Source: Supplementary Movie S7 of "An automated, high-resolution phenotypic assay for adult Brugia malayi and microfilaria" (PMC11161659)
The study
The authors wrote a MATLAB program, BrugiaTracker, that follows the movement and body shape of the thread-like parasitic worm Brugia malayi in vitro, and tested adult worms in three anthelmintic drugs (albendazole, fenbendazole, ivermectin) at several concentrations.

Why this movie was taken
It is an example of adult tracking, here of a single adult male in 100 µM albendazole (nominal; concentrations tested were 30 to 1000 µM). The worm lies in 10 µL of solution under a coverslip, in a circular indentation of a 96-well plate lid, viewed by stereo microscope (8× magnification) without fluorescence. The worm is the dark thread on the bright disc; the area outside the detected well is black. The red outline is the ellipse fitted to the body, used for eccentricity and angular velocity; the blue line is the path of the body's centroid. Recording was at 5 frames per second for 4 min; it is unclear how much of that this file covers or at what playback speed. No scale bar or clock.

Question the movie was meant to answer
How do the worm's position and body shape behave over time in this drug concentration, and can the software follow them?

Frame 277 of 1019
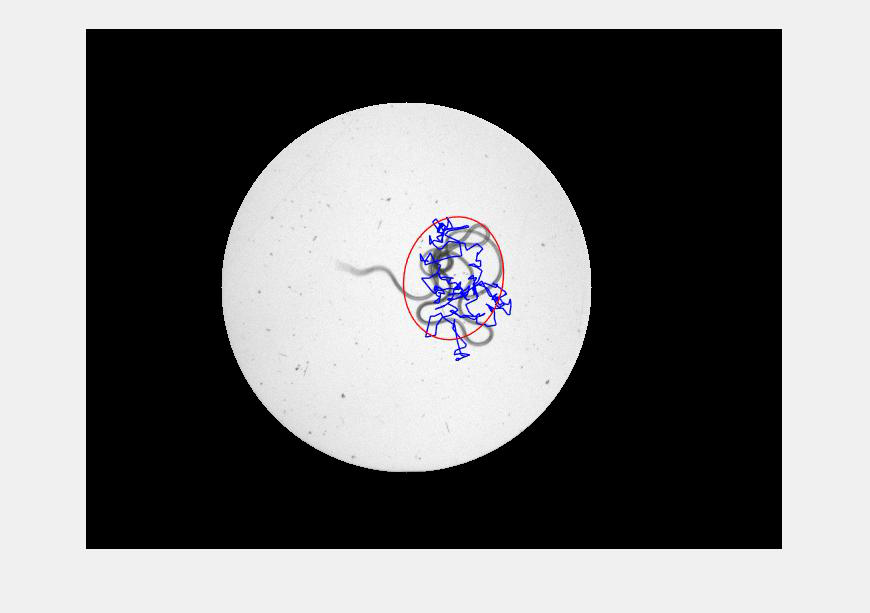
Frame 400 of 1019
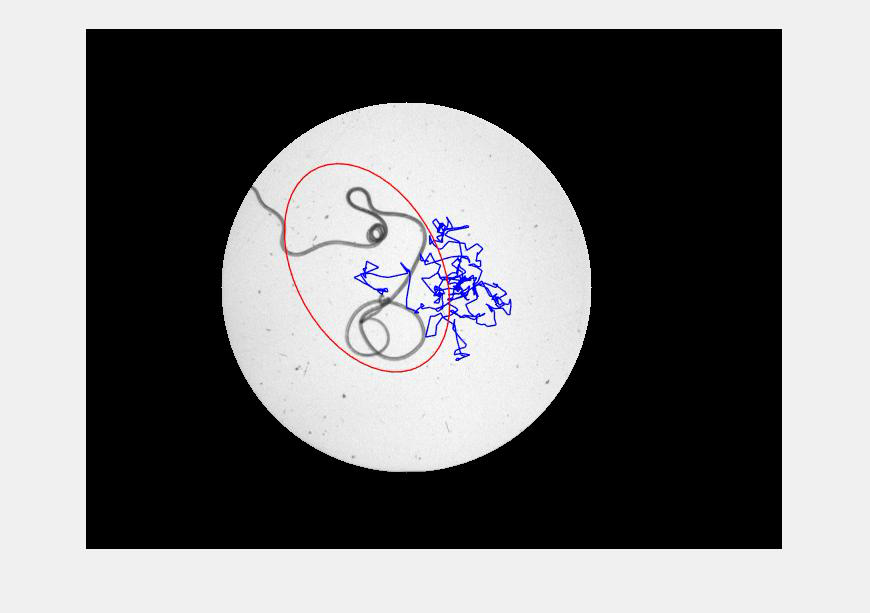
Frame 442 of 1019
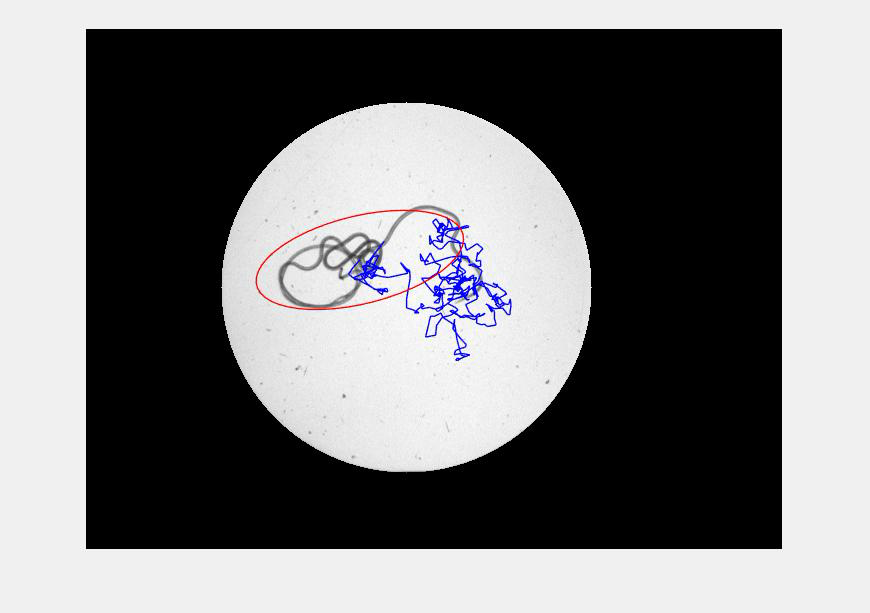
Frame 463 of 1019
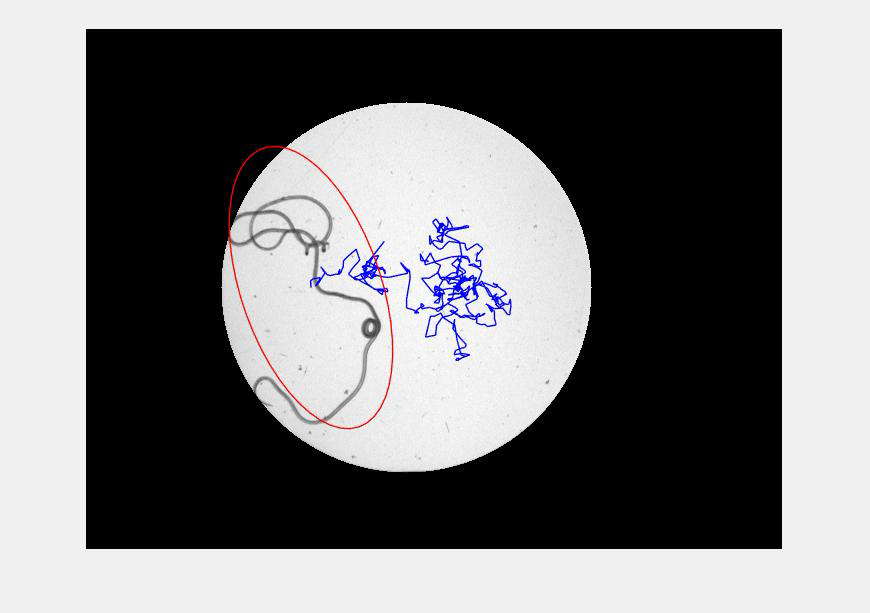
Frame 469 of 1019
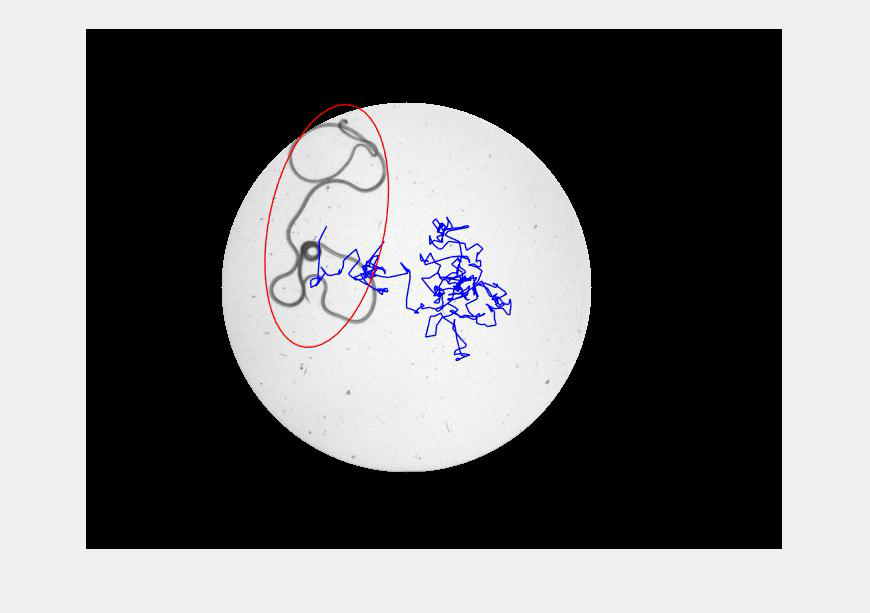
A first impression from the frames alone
The ring seems to gain turns, split and stack, then disappear, like a store of twist being loaded and discharged. The ring looks single around 103 to 204, thicker or double-walled at 233, 291 and 349, paired at 378, stacked at 400, dense at 463 to 469 and split into two at 475. After the worm settles by the margin (by 553) no such dense stack is obvious, and later side loops are mostly open or figure-of-eight (733, 988). The notes infer stored twist from individual events; the sequence suggests a change in number of turns over time. Nematodes lack circular body-wall muscle, so twist would have to come from three-dimensional bending or axial rolling of the ends. That is a guess, and defocus or an overlapping strand can also darken a ring.

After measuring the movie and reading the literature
A worm's two loops slide together and apart
In one parasitic worm, a dark ring that seems to gain turns is, in the stretch that can be followed, two neighbouring body loops that slide apart and stack again; dense rings become rare later, and whether twist is involved cannot be seen.

What could not be done comes first. Twist and the over-or-under order of crossing strands cannot be read in this movie, and no full midline was traced. The light-absorption count that I relied on at first is too loose to tell one turn from two on its own.

Adult Brugia males tangle constantly. This worm carries a small dark ring in the head-side half of its body. At frames 103 to 149 it is a single turn. From 363 to 403 the ring can be followed by eye: 19 of 21 sampled frames show two loops, first well apart, then overlapping, apart again, and finally stacked into a dark ring. In frame 393 there may be a third rim, and in 403 the rims merge. Then the stack opens into a figure-of-eight and a hairpin, which recrosses by 423. So within this stretch thickening is two existing loops lying over each other.

After that the case weakens. The worm is tangled from 425 to 443. A dense ring with a double rim reappears, but it is not proven to be the same pair. At 481 about four small loops are visible.

Absorption gives partial support. One dark and one paler loop should read 1.65 to 1.81; 9 of 22 frames do, 3 read higher and 10 lower. With another reasonable scale all 22 read 0.96 to 1.60, and loops in the control differ 1.5-fold. Some single-looking rings read 1.46.

The first reader's disappearance holds as a change in frequency: dense rings occur in 38 of 170 clear frames before 540 and 1 of 98 after. Small loops remain until the end. The rise from one loop to two is also real, though hidden in tangled frames. Loading and discharge of twist is therefore untested: it is not needed for 363 to 403, and not excluded for the whole course. An end passing through a loop would also do.

The distance from the head to the pair is 186 to 219 pixels in six hand-traced frames between 367 and 463, with an upward tendency; an earlier frame gives 298 for its single ring. A fixed position is not established.

The control worm gives 5 hits in 134 clear frames, some of them tail curls or crossings, and the ivermectin worm 0 of 110. With one worm each, no drug effect follows. The source paper already reports knots that decrease with dose and shows tight rings in stills. What remains is a detailed description of one worm's self-tangling.

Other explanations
1. Turns or twist accumulate and are later lost (first reader), about 20%, raised from 5%. For: one turn at 103-149, two by 331, about four small loops at 481, 38/170 against 1/98 dense-ring frames before and after 540. Against: the pair separates and restacks at 363-403 without a visible new turn; 405-423 shows a loop opening well before the end of the dense period. Needed test: signed crossings and axial roll; cannot be run here.
2. Overlying strands or defocus, about 10% for 363-403 and 457-463, where rims are separate in clean background; likely a contributor at 345-357, 381, 477-483 and 493-515.
3. An end threads a loop, adding or removing a turn: possible at 150-331 and after 475, no event caught; about 30% for those steps. Needed test: every frame and full tracing.
4. Albendazole effect: cannot be judged from one treated worm; paper reports knots in control and low drug too.

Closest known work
Nearest opened: PMC11161659, the source: same worms, reports knots becoming fewer with dose. What is left as new is only the frame-by-frame account of one pair of loops parting and restacking, and the fall in dense rings within one recording. PMC10523214 (opened for keyword passages only): worm collectives as entangled filaments; the passage returned has nothing on one worm's loops. PMC3269415, WormAssay: abstract in search only, not opened. Eight title-and-abstract searches returned no account of stacking loops in an adult filarial worm; several returned mainly off-topic papers, so absence is weak evidence.

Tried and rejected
First ring detector gave no output, replaced. Two crop sheets missed the ring. N as a stand-alone turn counter: rejected after checks because of scale dependence and the 1.5-fold control spread. Earlier statements withdrawn: that clean stacks mostly read 1.6-1.8, that the number stays near two after 331, that the position is nearly constant for about 150 frames (measured span is 367-463, 97 frames), and that no clean loss occurs. The detector also picks tail curls and crossings. Head-to-ring tracing not attempted at 189 and 233 and abandoned at 487. No repeated frames: successive differences 2.3-3.9 grey levels.

